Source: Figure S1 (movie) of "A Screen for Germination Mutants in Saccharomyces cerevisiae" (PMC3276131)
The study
The authors use the budding yeast deletion collection to look for genes involved in spore germination, the return of a quiescent spore to vegetative growth, and compare selected deletion strains with wild-type on solid and in liquid media. ERG6 encodes an enzyme of ergosterol (membrane sterol) synthesis.

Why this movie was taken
It is the live-imaging comparison of wild-type and erg6Δ (complete deletion) spores, both prototrophic. Purified, sonicated spores were placed between a glass slide and pads of SC-complete medium in low-melt agarose, and imaged at 30°C with a 100× objective. Transmitted-light greyscale; no fluorescent marker is described. Two panels side by side, one strain each; they are unlabelled, and wild-type left, erg6Δ right is assumed from the paper's order. Images were captured every 5 min for at least 12 h; the exact span and frame spacing of this file are not stated. No clock or scale bar is visible. The authors scored germination by appearance of the first bud.

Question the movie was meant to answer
Whether and when does each spore form its first bud, what do the cells do afterwards, and how do the two panels compare?

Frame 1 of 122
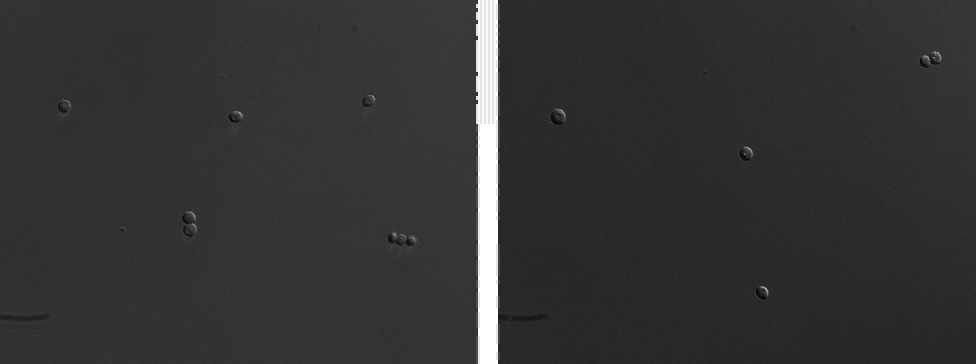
Each small round cell here is a haploid yeast spore, a product of meiosis held in quiescence inside a layered wall whose outer dityrosine and chitosan coats resist stress. From other work, glucose and other nutrients signal a spore, largely through Ras/PKA, to resume translation and metabolism, loosen that coat, swell, grow out in a polarized direction and finally re-enter the cell cycle with a first bud. That bud is the authors' endpoint.

The experiment asks whether this return to growth depends on Erg6, the methyltransferase acting late in ergosterol synthesis. Cells lacking it make altered sterols, which could disturb membrane fluidity, nutrient permease function or the polarized secretion that outgrowth needs, so a delay anywhere along the path is plausible.

At present the spores look ungerminated. The eight in the presumed wild-type panel (three single, one pair, one row of three) and the five in the presumed erg6Δ panel (three single, one pair) are compact and rounded, with no clear bud. The touching cells are probably sister spores, or spores stuck together after sonication. Size alone cannot show this, because the row's outer members and one member of the presumed erg6Δ pair are smaller than their partners, so a mother with a bud is excluded only if they do not grow. One presumed erg6Δ cell is somewhat larger than its neighbours, perhaps a bigger spore or a leftover vegetative cell.

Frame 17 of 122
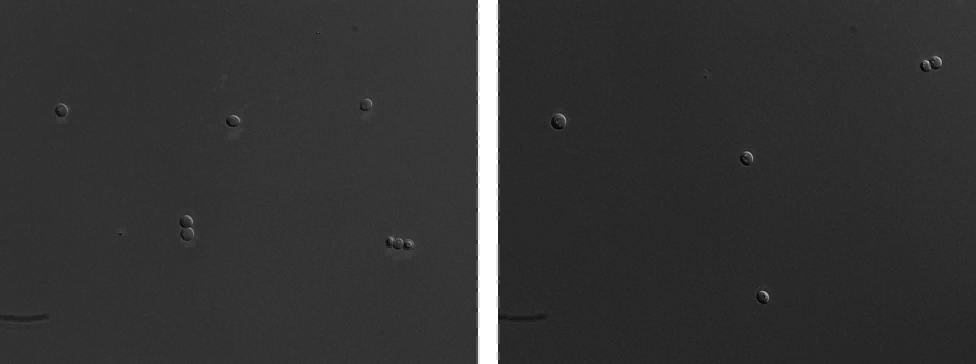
Neither strain has yet left the pre-budding phase. All eight presumed wild-type and five presumed erg6Δ cells remain rounded and unbudded, with no clear swelling or elongation, and any growth is too small to separate from changes in focus. If each frame is one 5-min capture, this covers about 80 minutes.

The lag does not mean the spores are inactive. In other work, spores given glucose resume translation, change their transcription and begin loosening the wall well before they bud, and most of that would be invisible here. DIC relief also reports poorly on the early loss of refractility that phase contrast shows. So no difference between the strains can be read yet.

The larger presumed erg6Δ cell has not budded either, which slightly weakens the idea that it is a leftover vegetative cell, though a starved, arrested one could also be slow to restart. The touching cells keep their relative sizes, which supports adhering spores rather than mothers with growing buds.

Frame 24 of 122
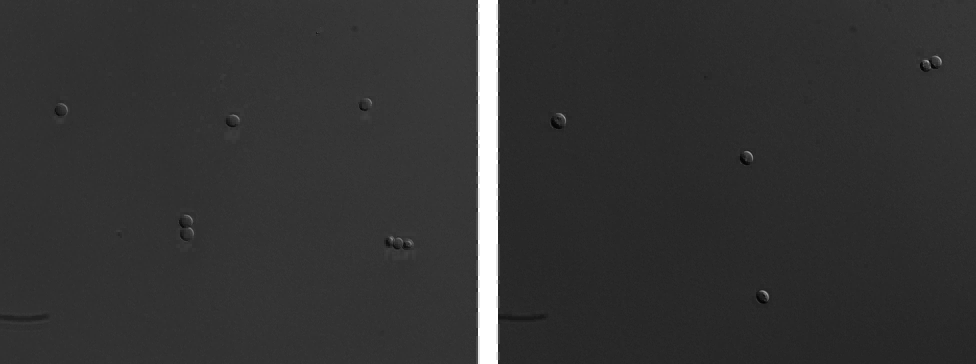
Both strains are still in the lag before budding. All eight presumed wild-type and five presumed erg6Δ cells remain single, rounded bodies with no bud or outgrowth. If each frame is one 5-min capture, nearly two hours have now passed. The middle single cell in the presumed wild-type panel looks slightly less oval, which could be the start of isotropic swelling, but the change is close to what a focus shift would produce, so I would not score it.

The lag is plausible for wild-type: in other work, spores in rich conditions usually take several hours to bud, because they must rebuild translation capacity, remodel the wall and grow enough to pass Start. Any effect of altered sterols on permeases or polarized secretion would probably show only once growth is visible, so equal inactivity here does not argue against an erg6Δ defect.

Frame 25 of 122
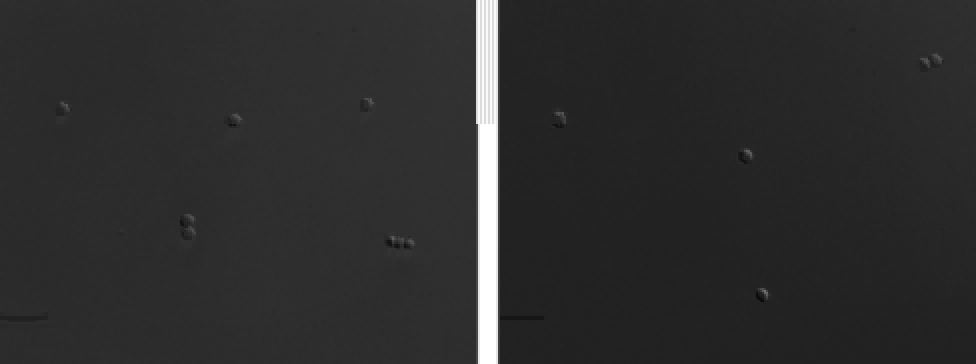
Neither strain has visibly moved on in this single step. All eight presumed wild-type and five presumed erg6Δ cells are still present in the same arrangement, with no bud that can be identified. The ragged outlines and lost internal detail appear in every cell of both panels at once, so they reflect coarser video compression rather than wall breakdown, lysis or outgrowth. Polarized outgrowth would build up over many minutes and start at different times in different spores, because each one passes through wall remodelling and Start on its own schedule.

This frame can rule out a large new bud, but not slight swelling or a tiny emerging one. It therefore neither supports nor weakens the possible early swelling of the middle single presumed wild-type spore, and the two strains still cannot be told apart.

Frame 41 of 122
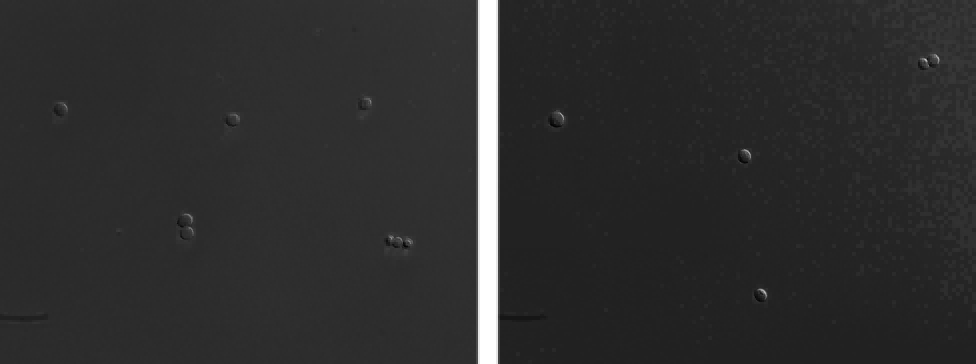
Swelling has probably begun in one presumed wild-type spore, although no first bud is identifiable on any of the eight presumed wild-type or five presumed erg6Δ cells after about 3 h 20 min at one 5-min capture per frame. The outlines are smooth again and all cells are intact, so the earlier raggedness was indeed compression.

The upper cell of the presumed wild-type pair gains roughly a fifth in projected area over this interval, while the touching lower cell barely changes. Focus or illumination would alter both alike, so this is most simply growth as the wall loosens and water and new material enter, with neighbouring spores on different schedules. The row of three does not grow, and the three single presumed wild-type spores change too little to score.

In presumed erg6Δ, the larger cell gains perhaps 5% and the others stay near their starting size with crisp relief. That would fit a slower start, but most presumed wild-type spores have not grown yet either, so a strain difference is not established.

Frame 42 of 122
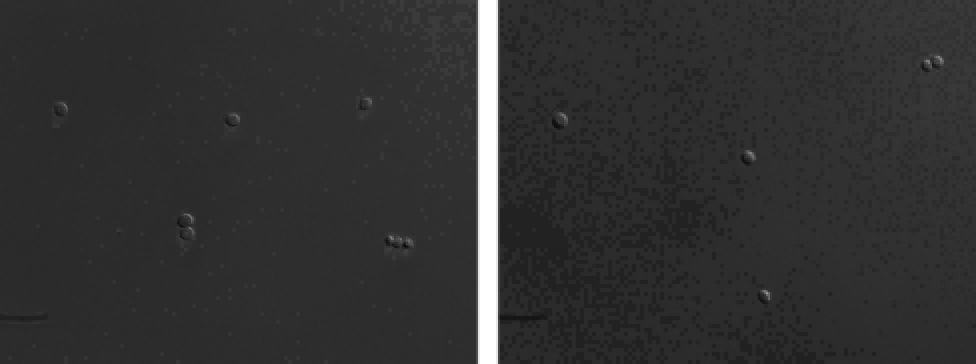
Neither strain has advanced visibly over this single step. All eight presumed wild-type and five presumed erg6Δ cells remain rounded, with no bud that can be identified. The presumed erg6Δ cells have all shifted together by about the same small distance and kept their spacing, so the slide or pad moved. Yeast spores have no motility, and growth would displace or reshape cells individually.

The grainier relief comes from coarser compression and hides the internal texture visible one frame ago, so its loss should not be read as spore-wall or cytoplasmic remodelling. The presumed wild-type pair still looks broad and round, compatible with the swelling of its upper cell over the preceding captures, but one 5-minute step would add too little to measure. The row of three stays small and compact. A strain difference in germination timing is still unresolved.

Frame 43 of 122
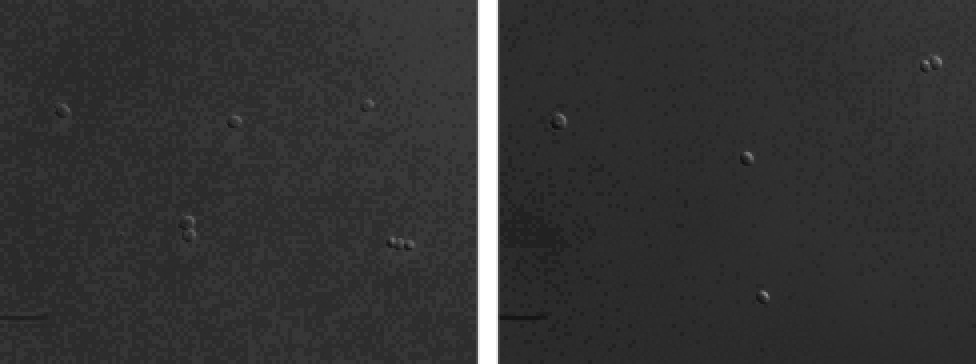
Both strains remain in the pre-budding phase about 3.5 h in, if each frame is one 5-min capture. All eight presumed wild-type and five presumed erg6Δ cells are still present, and none has an identifiable bud.

The presumed wild-type spores have all moved together by a similar small amount while keeping their spacing, so the mount or stage shifted and no individual cell grew or moved. They also all look smaller and fainter at once, including the pair. A spore would not shrink that way in one step along with all its neighbours, so the cause is coarser compression of the whole field, and cell size cannot be read here. It does not undo the swelling of the pair's upper cell, which built up over several sharp captures while its touching partner stayed nearly constant. Wall loosening and renewed translation may be under way elsewhere, but neither is visible, and the strains still cannot be separated.

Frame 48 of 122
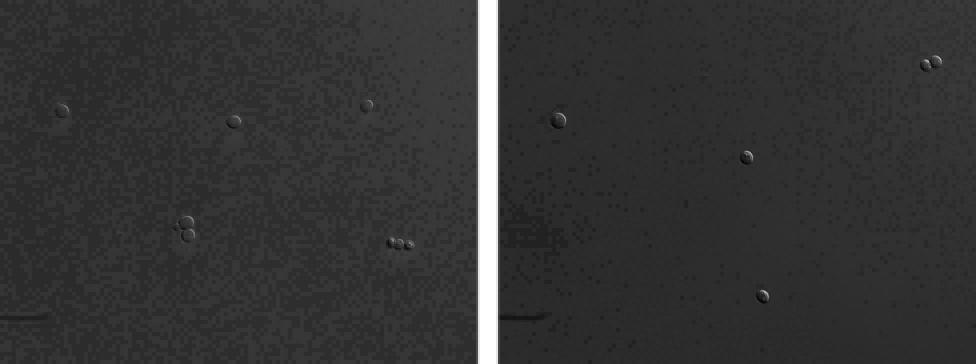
The presumed wild-type pair is probably reaching the endpoint: a tiny body appears beside the junction of the two cells, against the upper one, at about 3 h 40 min (if each frame is 5 min), and it persists and becomes clearer over the next captures. A first bud is plausible, because it forms on the cell that had already swollen by about a quarter. It would mean that this spore had passed Start and that Cdc42-polarized actin was directing secretion to one cortical site. It is still small and irregular, so shed coat material or debris remains possible. Continued growth while attached would confirm a bud.

The middle single presumed wild-type spore is also starting to swell, by roughly a tenth, and the left one perhaps by a little less. The right single spore and the row of three have not grown, so germination is staggered.

No presumed erg6Δ cell shows a bud, and its ordinary-sized single cells have gained little or nothing. The larger one shows internal structure, perhaps a vacuole or granule, but no outgrowth. One candidate bud does not establish a strain difference.

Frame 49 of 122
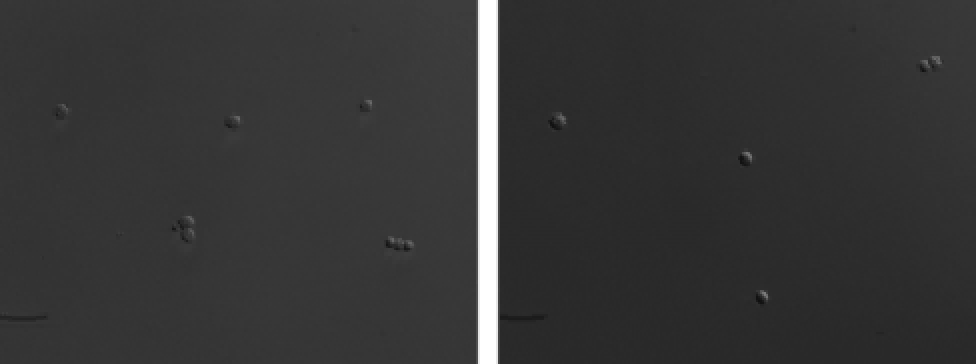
Neither strain has clearly advanced over this step, which would be about 5 minutes if each frame is one capture. The small body beside the presumed wild-type pair is still there, so it is not a one-frame artefact. Its darker, irregular look appears together with blocky outlines in every other cell, so coarser compression explains it and it is no evidence against a bud. A bud should stay joined at its neck and enlarge smoothly as secretory vesicles deliver membrane and wall enzymes to it. A first bud remains the better reading, with shed coat material or debris still possible until it enlarges while attached.

The other presumed wild-type cells and all five presumed erg6Δ cells remain unbudded. The internal structure seen earlier in the larger presumed erg6Δ cell cannot be followed, because coarser compression has flattened detail in every cell, so its loss says nothing about vacuoles or cytoplasm. The timing comparison between the strains remains open.

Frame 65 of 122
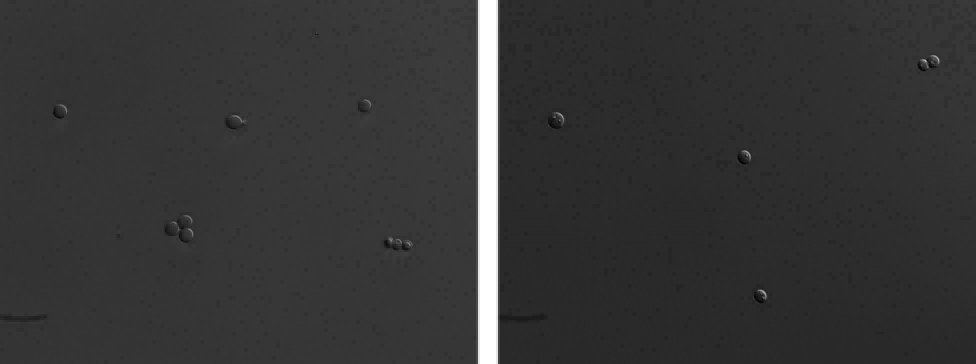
The presumed wild-type spores are starting to re-enter the cell cycle. Beside the pair, the small body has enlarged smoothly while staying in place, nearing the size of its neighbours within about an hour and a half of its appearance (at 5 min per frame). That is growth by sustained delivery of membrane and wall material, so it is a first bud, begun around 3 h 40 min. Cytokinesis cannot be judged here.

The middle single spore swelled until its projected area was about a third above its early size, became more oval, then put out a small bud at one end of its long axis from about 5 h 10 min. This order fits growth to Start followed by polarized budding, with Cdc42 probably focusing secretion at that pole. In other work, septin Cdc10 already marks one edge of a resting spore, and growth and the bud follow there (PMC2258198). The left and right single spores are swelling more slowly, while the row of three has not grown, so timing varies widely.

No presumed erg6Δ cell has budded. The larger one again shows internal granules or vacuoles and, like its single neighbours, has enlarged only slightly. Two budding events against none among five cells suggest a delay, without yet establishing it.

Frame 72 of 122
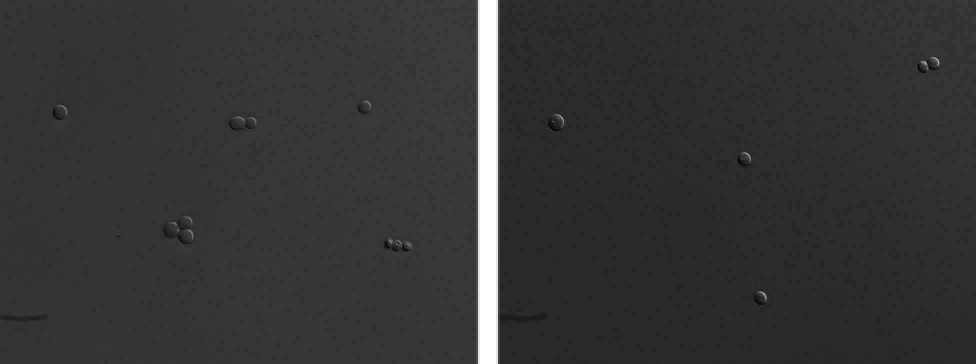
The middle single presumed wild-type spore is completing its return to vegetative growth. Its bud swells steadily from a tiny knob to more than half the mother's width over about 35 minutes (at 5 min per frame), while the mother stays oval and about the same size. Surface growth has therefore been channelled almost entirely into the bud, as expected when actin cables carry secretory vesicles through a neck held narrow by septins. The bud is rounded, which probably reflects the usual change from tip-directed to more even growth as mitotic Cdk1 activity rises; mitosis itself cannot be seen.

The three-cell cluster shows no new bud, but its first daughter keeps enlarging, by roughly a fifth in projected area, and is now at least as large as the two spores. It is therefore still gaining material, and whether it is attached or already in its own G1 is not visible. The left and right single spores also remain unbudded, the left one still swelling, and the row of three is unchanged.

No presumed erg6Δ cell has budded by about 5 h 55 min. The larger one's internal texture varies with image quality and gives no evidence of outgrowth. The delay remains suggestive, since most presumed wild-type spores have not budded either.

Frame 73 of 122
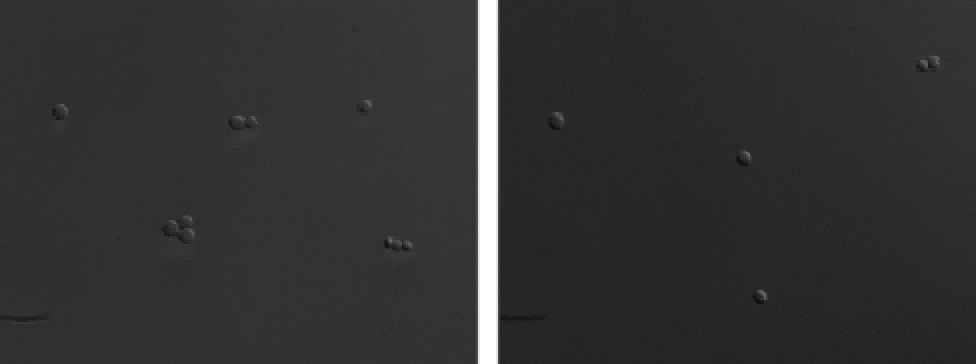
Neither strain visibly advances over this single step, about 5 minutes at one capture per frame. The budded single presumed wild-type spore keeps its daughter attached and of similar size. That fits a bud that needs tens of minutes to fill, so one interval adds too little surface to resolve. The three-cell cluster also keeps its arrangement, with no second bud identifiable on either original spore or on the first daughter.

The other two presumed wild-type single spores, the row of three and all five presumed erg6Δ cells show no bud that can be identified. The angular outlines and the loss of the larger presumed erg6Δ cell's internal granule come from coarser compression affecting every cell at once, so they say nothing about vacuoles, wall remodelling or lysis. A very small new bud could be hidden here. The count stays at two presumed wild-type budding events against none in presumed erg6Δ at about 6 h, still suggestive only.

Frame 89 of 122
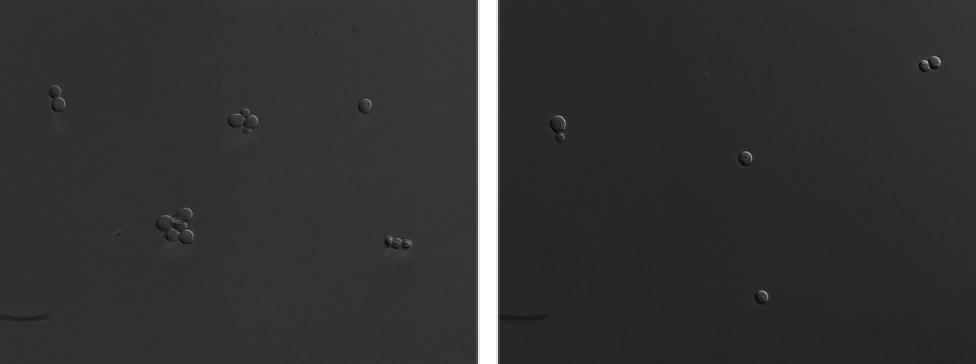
The presumed wild-type germinants are now proliferating. The left single spore put out its first bud at about 6 h 25 min (at 5 min per frame), after swelling by about a third in projected area, and the bud is now a large daughter. In the middle, the spore and its first daughter have both grown, and two tiny buds appear beside their junction at about 7 h. Probably each cell makes one, having completed division and passed Start again. Budding next to the previous division site fits the axial pattern of haploid yeast, set by landmarks such as Bud3 and Axl1. The three-cell cluster gains three buds in about an hour, the first beside the lower spore of the pair, which had itself swollen by about a third. With three parents and too little time for one to bud twice, both spores of the pair have probably germinated. The right single spore has swollen but not budded, and the row of three is unchanged.

In presumed erg6Δ, the larger cell swells by nearly a third and buds from about 6 h 45 min, so altered sterols do not block polarized growth there, though its starting size makes it a poor guide to typical timing. The other two single cells have now swollen by roughly a fifth without budding, and the pair has not grown. One of five has budded against at least three, probably four, of eight, strengthening the case for a delay.

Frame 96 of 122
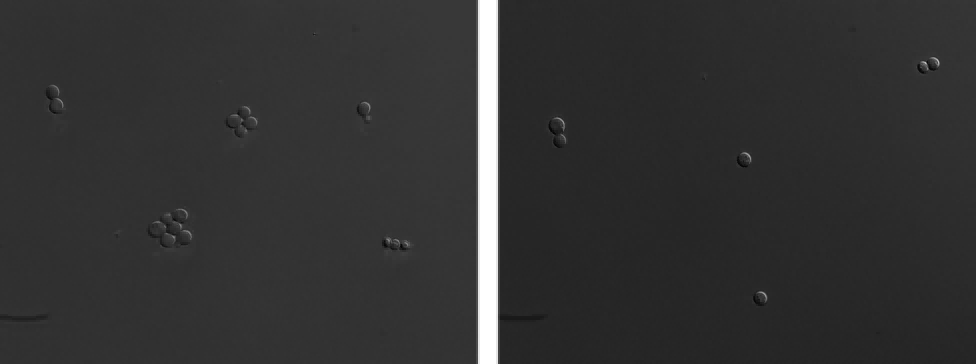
All three single presumed wild-type spores have now germinated. The right one, which swelled by about a third before budding, puts out a first bud at about 7 h 30 to 7 h 35 min (at 5 min per frame), and the bud enlarges over the next captures. In the middle microcolony, the two new buds fill together to nearly the size of their parents. Daughters usually lag in G1 until they are large enough to dilute or override Whi5 inhibition, so this near-synchrony suggests that the first daughter was already close to the size needed for Start. In the cluster, the three buds present earlier enlarge, making six bodies, and a seventh tiny one appears at its edge. The row of three remains small and unbudded.

In presumed erg6Δ, the larger cell's bud fills at a pace roughly like wild-type buds. In this one atypical cell, secretion into the bud is therefore not obviously limiting, and any defect may act earlier. The other two single cells are still unbudded but a little larger and rounder than at the start, so they are growing slowly toward a bud and are not dormant. The pair has not grown. The count is one of five budded, against at least four and probably five of eight.

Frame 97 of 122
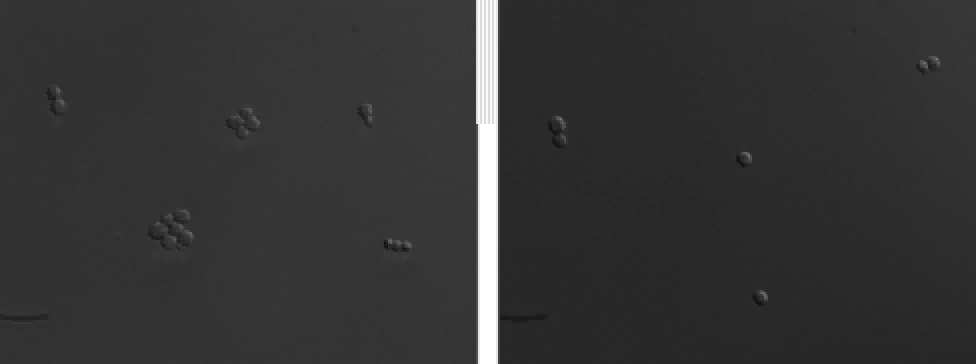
Neither strain visibly advances over this single step, at about 8 h if each frame is one 5-min capture. The right single presumed wild-type germinant still carries its young bud. Mother and bud now appear merged into a wedge, but every cell in both panels becomes blocky at once, so this is coarser compression and not a loss of the neck, fusion or lysis. A bud this young probably needs tens of minutes of continued secretion to fill, so 5 minutes of growth would be hard to resolve even in a sharp view.

The four-cell middle microcolony, the larger cluster and the left mother-daughter pair keep their arrangements, with no new bud identifiable. The row of three stays compact.

In presumed erg6Δ, the larger cell keeps its well-grown bud and the other four cells remain unbudded. The count is unchanged, at one of five against at least four of eight, though a tiny new bud could be missed here.

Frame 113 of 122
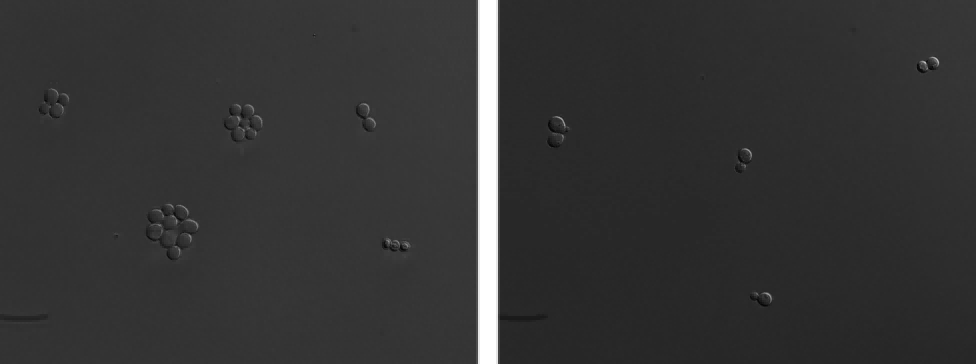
The presumed erg6Δ spores are now germinating on their own schedule. The middle and lower single cells put out first buds at about 8 h 40 min and 9 h (at 5 min per frame), each after swelling by about a third in projected area. The presumed wild-type singles also swelled by about a third but budded between 5 h 10 min and 7 h 35 min. Altered sterols therefore seem to slow the approach to the first bud without changing how much growth precedes it; whether nutrient sensing, wall remodelling or biosynthesis is slow is not visible. The larger cell makes a second bud beside the neck, as axial budding would place it. The adhering pair remains unbudded.

The left presumed wild-type pair gains two buds about 25 minutes apart, and the middle four become at least seven. In the largest microcolony, a right-hand cell elongates and a lower central cell grows a pointed corner toward it; by the end their outlines begin to join. This is probably mating: the cluster descends from two touching spores, which could be opposite mating types, and in other work pheromone directs partners to grow toward each other and fuse (PMC3718343). Overlapping cells remain possible. The row of three still has no bud. The count is three of five against at least four, probably five, of eight.

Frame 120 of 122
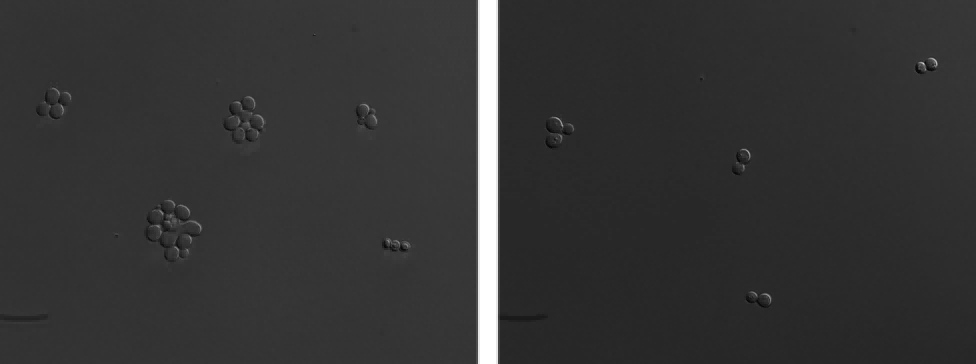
The largest presumed wild-type microcolony now probably contains a zygote. The right-hand and lower central cells that grew toward each other become one dumbbell with a broad, smooth neck by about 9 h 35 min (at 5 min per frame), and the boundary between them fades while nearby cell borders stay sharp. From other work, partners of opposite mating type dissolve the walls between them and fuse (PMC3718343). No nuclear or membrane marker confirms it here. A smooth cell beside the neck then turns bright and breaks into granules within about 10 minutes, too abruptly for budding, so it has probably lysed. A failed attempt to fuse would be one cause, since opening the wall too early can burst a mating cell (PMC3718343), but that is a guess.

The right presumed wild-type mother and daughter put out small buds at their junction, about two hours after that spore's first bud. Small buds also appear in the two larger microcolonies, while the left four-cell group mostly fills out its smaller members. The row of three is unchanged.

In presumed erg6Δ, the larger cell's second bud enlarges while attached to about half its neighbours' width, and the middle and lower germinants' first buds fill over about 35 minutes, so altered sterols leave secretion and wall growth working once budding begins. The adhering pair remains unbudded.

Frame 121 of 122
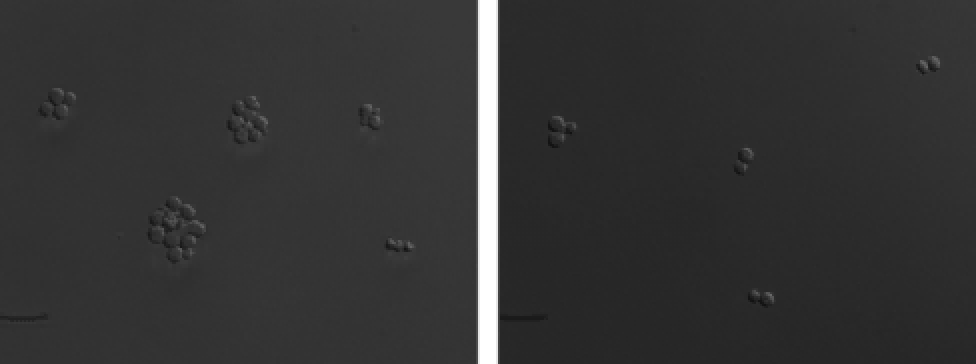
Neither strain visibly advances over this single step, at about 10 h if each frame is one 5-min capture. Every presumed wild-type microcolony keeps its arrangement. In the largest, the probable zygote keeps its dumbbell form and the irregular remains beside it are still there, so the collapse of that cell was not a passing focus artefact. The right germinant's small junction buds are now hard to separate from their parents; because all cells in both panels become blocky together, this is coarser compression, not bud loss or fusion.

In presumed erg6Δ, the larger cell keeps its second bud and the middle and lower germinants keep their first, while the adhering pair shows no identifiable bud. The row of three in presumed wild-type also stays compact. The count remains three of five against at least four, probably five, of eight, so a later start, not failure to bud, is still the best reading of the erg6Δ phenotype, though from very few spores.

